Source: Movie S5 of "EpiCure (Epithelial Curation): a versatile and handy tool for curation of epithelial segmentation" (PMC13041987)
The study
The authors build software for checking and correcting cell outlines and tracks in 2D time-lapse movies of epithelia, where cells are tightly packed. Users from several labs tried it on cropped movies of their own tissues (fly, quail, zebrafish).

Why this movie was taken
It is the Drosophila pupal abdomen test case, a small crop of abdominal histoblasts from an earlier study. Left panel: raw image, cell contours marked by E-cad::GFP (grey); a cyan signal is also visible, but the caption does not say what it is. Middle panel ("Uncorrected"): the initial computer segmentation. Right panel ("Corrected"): the segmentation after a user's manual curation. Each coloured patch is one segmented cell; EpiCure gives each cell and track its own ID and colour. Whether colours are meant to match between the two panels is not stated. No experimental treatment is mentioned. The printed clock runs from 0 to 145 min over 30 frames, about 5 min apart. Scale bar 15 µm.

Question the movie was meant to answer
How do the segmented cells compare before and after manual correction, against the raw image and over time?

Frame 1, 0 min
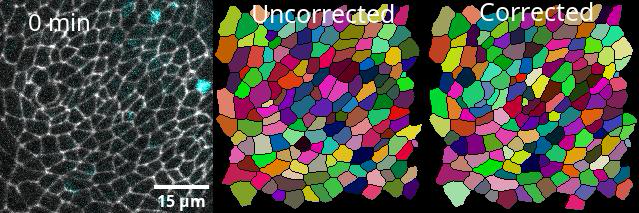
The tissue is the pupal abdominal epidermis of Drosophila, here a sheet of histoblasts. In other work, these small diploid cells are set aside in nests in the larva, then proliferate and spread at metamorphosis, replacing the large polyploid larval epidermal cells, which are extruded and die. E-cadherin joins neighbours in an apical belt of adherens junctions coupled to actomyosin, so E-cad::GFP outlines each cell's apex. As junctions shrink and grow, cells can divide, swap neighbours or delaminate while the barrier stays sealed. Following these events requires keeping every cell's identity through time, so the movie tests how well automatic outlines and hand-curated ones capture the living sheet.

At 0 min the epithelium is confluent, with roughly two hundred polygonal cells, mostly 3–5 µm across, meeting along continuous E-cad junctions without gaps. No larval-sized cell is evident, so this patch probably lies within already established histoblast territory. Apical areas vary, as expected if cells are at different cycle stages or under uneven tension. One rounder cell on the left, ringed by smaller neighbours, may be rounding for mitosis, though a single frame cannot show this. The second signal is concentrated in a few spots; its identity is not given, so it cannot yet be tied to cell fate.

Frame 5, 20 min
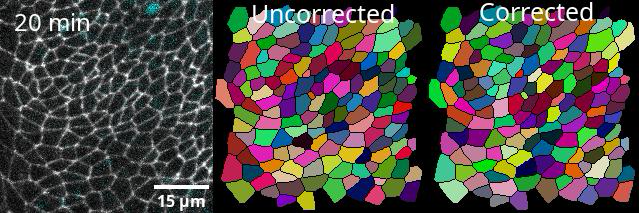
The histoblasts are still cycling, and the earlier suspicion about the rounder left-hand cell is borne out: by 5 min two cells occupy its place, and the curated segmentation replaces its identity with two new ones. A second cell, at the lower left, swells into a smooth circle about 10 µm across by 10 min and is replaced by smaller polygonal cells by 15 min. In other epithelia, such mitotic rounding comes from cortical actomyosin and osmotic pressure, and the daughters then build a new E-cad junction between them, so the sheet stays sealed.

Near the first division, a small cell loses most of its apical area between 5 and 15 min and is gone from the curated outlines by 20 min. E-cad first rings its shrinking apex brightly, then collapses to a compact bright focus where the neighbours meet. This is probably delamination, driven by apical constriction and perhaps neighbour crowding, but its basal exit and fate are not visible. The second signal's spots come and go without following a given cell, so they do not explain this loss.

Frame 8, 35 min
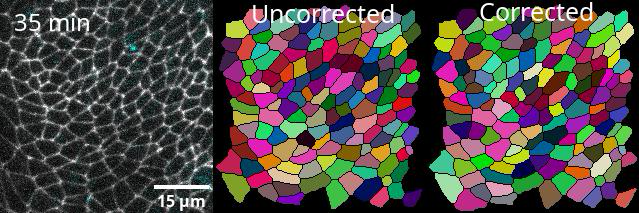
The histoblast sheet stays sealed and mostly keeps its neighbour relationships while individual apices change shape, consistent with slow junction remodelling. I see no division as clear as the two earlier ones. One cell near the left margin broadens by 35 min, perhaps the start of mitotic rounding.

Above the centre, another very small cell narrows through 30 min and is missing from the curated outlines at 35 min. E-cad still makes a bright focus at its place, so the cell may have delaminated, or its apex may simply be constricted below what can be outlined. A similarly tiny neighbour does the opposite, roughly tripling its outlined area between 20 and 35 min, so a small apex does not by itself mean a cell is about to leave.

Toward the lower right, the automatic outlines fuse a small cell with its larger neighbour at 30 min, then separate them under new identities at 35 min. A fusion undone in 5 min is more probably a missed, faint E-cad junction than cell fusion or division. Likewise, cells vanishing at the crop's edge need not have left the epithelium.

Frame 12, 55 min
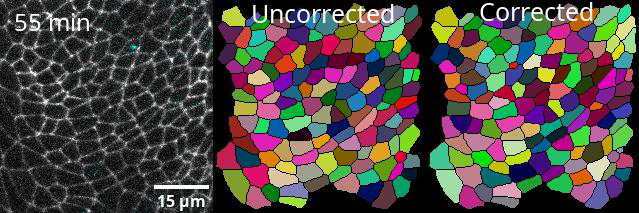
The left side of the histoblast sheet is losing apical area cell by cell while its barrier stays closed. One small cell there narrows steadily from 35 to 45 min and is absent from the curated outlines by 50 min, with the surrounding apices meeting over a bright E-cad streak and no gap, which favours delamination. A second, a few micrometres away, shrinks to a sliver and drops out of the curated outlines at 55 min, but E-cad still borders a narrow slit there, so its apex is nearly closed rather than gone. Actomyosin constriction within the shrinking cell, pressure from its neighbours, or both could drive this, but neither myosin nor basal exit is visible. A third nearby cell has also shrunk markedly by 55 min but is still present, so it may follow or recover.

These events lie near the earlier division and delamination, suggesting local crowding. The second signal does not mark them. The left-margin cells keep their curated identities, so the broadening noted at 35 min was probably a shape fluctuation, not mitotic rounding.

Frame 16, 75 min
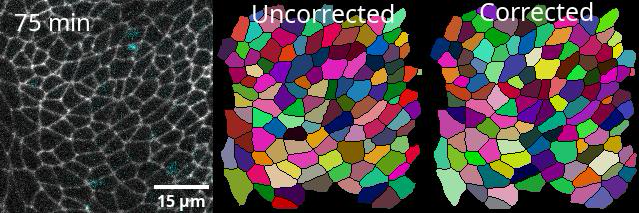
The histoblast sheet is expanding as a whole: it stays closed while the curated outlines in view have fallen from about 180 to about 140 since 0 min and the typical apex has widened by nearly a third. Neighbouring cells spread apart and slide together past the field, more along one axis than the other. Growth, flattening and pulling from outside could each contribute.

Within this spreading, two tiny apices hover near closure. On the left, the sliver missing at 55 min is outlined again at 65 min and absent at 70 and 75 min, a likely slow delamination; a faint spot of the second signal overlies it once, at 70 min, which is too little to interpret. Above the centre, the tiny cell missing at 35 min is back in the same place with the same curated identity from 45 min, widens to 65 min, and is absent again at 75 min. Its earlier disappearance was therefore not exit: an apex can stall near closure, or reopen. Basal exit remains unseen.

Farther right, one apex more than doubles, from about 13 to 31 µm² between 60 and 70 min, while those around it change more modestly; I see no clear division.

At the right margin, the automatic tracking gives what looks like one persistent cell three identities between 60 and 70 min. This reflects tracking limits rather than cell replacement or death.

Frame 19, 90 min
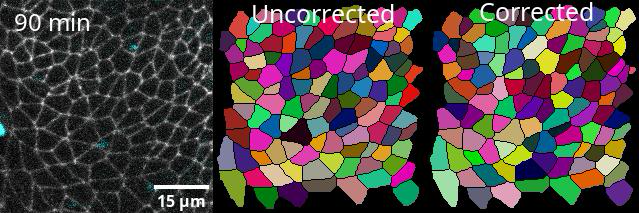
The histoblasts are dividing again after about an hour in which I could see no division. Near the upper right edge, one apex swells from an elongated shape to a rounded one about 8 µm across at 80 min, then smaller apices occupy its place by 85–90 min. This fits mitotic rounding and division, the best candidate since 20 min, though the nearby crop border and changing identities make daughter assignment uncertain.

Above the centre, the same tiny cell that vanished and returned before is outlined again as a sliver at 80 and 85 min and is missing at 90 min. Because it has already reopened twice, this absence alone does not show delamination; the apex may be fluctuating around complete closure. Just below and left of centre, one cell roughly doubles its apical area between 75 and 90 min while a small neighbour narrows, so area is being redistributed within a sheet that stays sealed. E-cad junctions cannot show whether the growing cell pulls or merely fills freed space.

A very bright patch of the second signal appears at the left margin at 90 min. Its source is unknown; a cell or debris entering from outside is possible.

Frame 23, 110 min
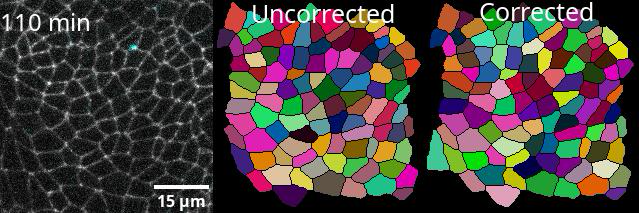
The histoblast interior is quiet, but cells at its margins enter mitosis. At the left edge, a large cell rounds to about 9 µm at 105 min, and two smaller apices lie in its place at 110 min, a probable division. At the upper right corner, another cell is dark, smooth and about 8 µm across at 110 min, squeezing its neighbours, so it is probably in mitosis. Neither segmentation outlines these two rounded cells, which would hide both events from a lineage.

Elsewhere apices trade area while the barrier stays sealed. On the left, one shrinks to about 5 µm² by 105 min and is back to about 11 µm² at 110 min, and the cell below and left of centre that enlarged by 90 min returns from about 35 to 21 µm². Such reversals probably reflect fluctuating actomyosin tension between linked neighbours, though myosin is not visible. One cell near the lower border broadens by about half in both segmentations; growth before division or stretch could explain it.

The bright left-margin signal is gone by 95 min. One upper spot, by contrast, has kept its position since about 35 min while the epithelium slid several micrometres past it, so it is not carried by the sheet. Cells dropping out along the lower border do not show cell loss.

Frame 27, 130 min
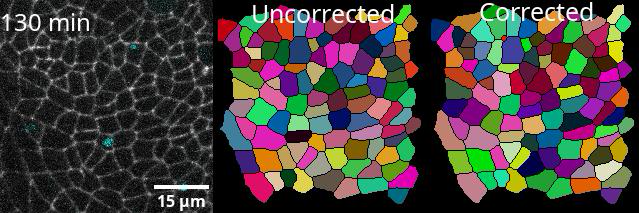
The histoblasts now divide in the interior as well as at the margins. The cell that was round at the upper right corner at 110 min appears as two smaller apices by 115 min, though the crop border makes this tentative. At the lower left, one cell swells to nearly 9 µm between 110 and 115 min, and by 120 min two daughters share its place, then become more compact. Near the upper centre, a cell rounds to about 8 µm across at 120 min and is replaced by smaller apices at 125 min. Its neighbour below and to the right is rounded at 125 min and replaced in turn by 130 min. Rounding and division each fit within one or two 5-min steps, much faster than the drift in shape elsewhere. The two neighbours may share similar cycle timing, or the first division may have relieved confinement; the frames cannot decide.

Left of these divisions, the tiny apex that has come and gone before is a speck in the curated outlines at 115 and 130 min and absent at 120–125 min, still hovering near closure. At the left edge, one apex narrows to a wedge while its outer neighbour expands, suggesting junction remodelling. The stationary spot of the second signal lies beside the rounded neighbour but long predates it, and the other spots lie elsewhere, so the signal does not mark mitosis.

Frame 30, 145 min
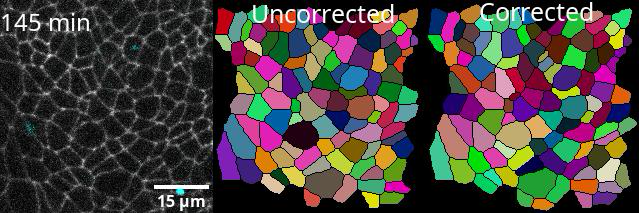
The histoblast sheet ends in a burst of proliferation, extending the one that began around 120 min. Just left of centre, one apex is rounded at 135 min and replaced by smaller cells at 140 min. Two more, in the right half, swell to roughly 8 µm by 140 min and have smaller apices in their place by 145 min. A cell at the lower right margin behaves similarly, but the crop border makes its division less certain. As these cells round, neighbours are squeezed, then regain area, while E-cad contacts keep the sheet closed.

Two further cells, one below and left of centre and one near the lower border, are large and round at 145 min, about 8 and 9 µm across, so they are probably in mitosis, though their divisions are not seen. The first is the cell that widened around 90 min and shrank again by 110 min; its apex more than doubles in the last 5 min, so the final rounding is separate from that slow swelling. This clustering suggests similar cycle timing or mechanical coupling, but could be chance in a small crop.

The tiny apex noted at 130 min is absent from the curated outlines from 135 min to the end. It has been missing and returned before, so delamination remains possible but unproven. The large cell newly outlined at the left margin was included by segmentation, not born.

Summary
Histoblasts build the adult abdominal epidermis, and E-cad junctions let them divide, deform and leave without opening the sheet. Here the barrier stays closed for 145 min. Two cells divide by 15 min, and no division is seen for about an hour. One cell then divides at 80–85 min, two probably do at the margins at 105–115 min, and about six follow at 120–145 min, with two more large and round at the end. Rounding and division take one or two 5-min steps. Three small apices on the left shrink away, by 20, 50 and 70 min, with neighbours closing over each site. This suggests delamination, though basal exit is never seen. A fourth tiny apex above the centre repeatedly drops out of the curated outlines and returns, so its fate is open.

The largest change is gradual expansion. Curated cells in view fall from about 180 to about 115 by 110 min while the typical apex grows from about 14 to 21 µm². Cell tracks and motion in the raw image both show the sheet spreading by roughly half in area by then, about 1.5-fold along one axis over the whole movie and little along the other. Cells carried out of the crop explain most of the fall in number. In other work, histoblast nests expand mainly by division, with a smaller, variable contribution from cell area and little from extrusion [PMC8967408]; this window shows mostly the area part. Growth, flattening and stretching remain possible.

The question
Partly answered. Both segmentations recover the same packing of cells, and outlines look broadly similar at 0, 35, 75, 110 and 145 min. The clearest differences are local: automatic outlines fuse two cells at 30 min and separate them at 35 min under new identities, and one right-margin cell gets three identities at 60–70 min. The curated version keeps the second of these cells under one identity and includes a large left-margin cell at 110 min that the automatic version omits. Curation therefore matters most for histories of division and loss. It is not complete: one tiny apex disappears from the curated outlines at 35–40, 75 and 90–110 min and returns each time, and neither version outlines the rounded margin cells at 105 and 110 min. A single missing frame should not be scored as delamination. Error rates cannot be read from these panels, colours may not match between them, and border cells remain unreliable.

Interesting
First, apices widen during a pause in visible division, then divisions cluster. Size or stretch might promote mitotic entry, but one cell below and left of centre doubled its apex by 90 min, shrank back by 110 min and rounded only at 145 min. In other histoblasts, cycle time did not correlate with apical area, and division rate oscillated with a period of about 4 h [PMC8967408], so a shared cycle rhythm is the better guess. FUCCI reporters with laser ablation to alter tension would test it.

Second, the three better-supported losses lie within about 10 µm of one another on the left, in the more crowded first half. Crowding may trigger exit, yet another tiny apex re-expanded after 20 min. I am moderately sure of the losses, unsure of the cause; z-stacks with caspase and myosin reporters, plus caspase inhibition, would help.

Third, one spot of the unidentified signal stays near the upper centre from 35 to 145 min while epithelial cells beside it move about 8–10 µm. It is therefore not in a cell carried by the sheet; something fixed above or below it, such as debris, or an imaging fault are possible. Other spots come and go and may be mobile cells. Identifying the marker and imaging it in depth would decide.

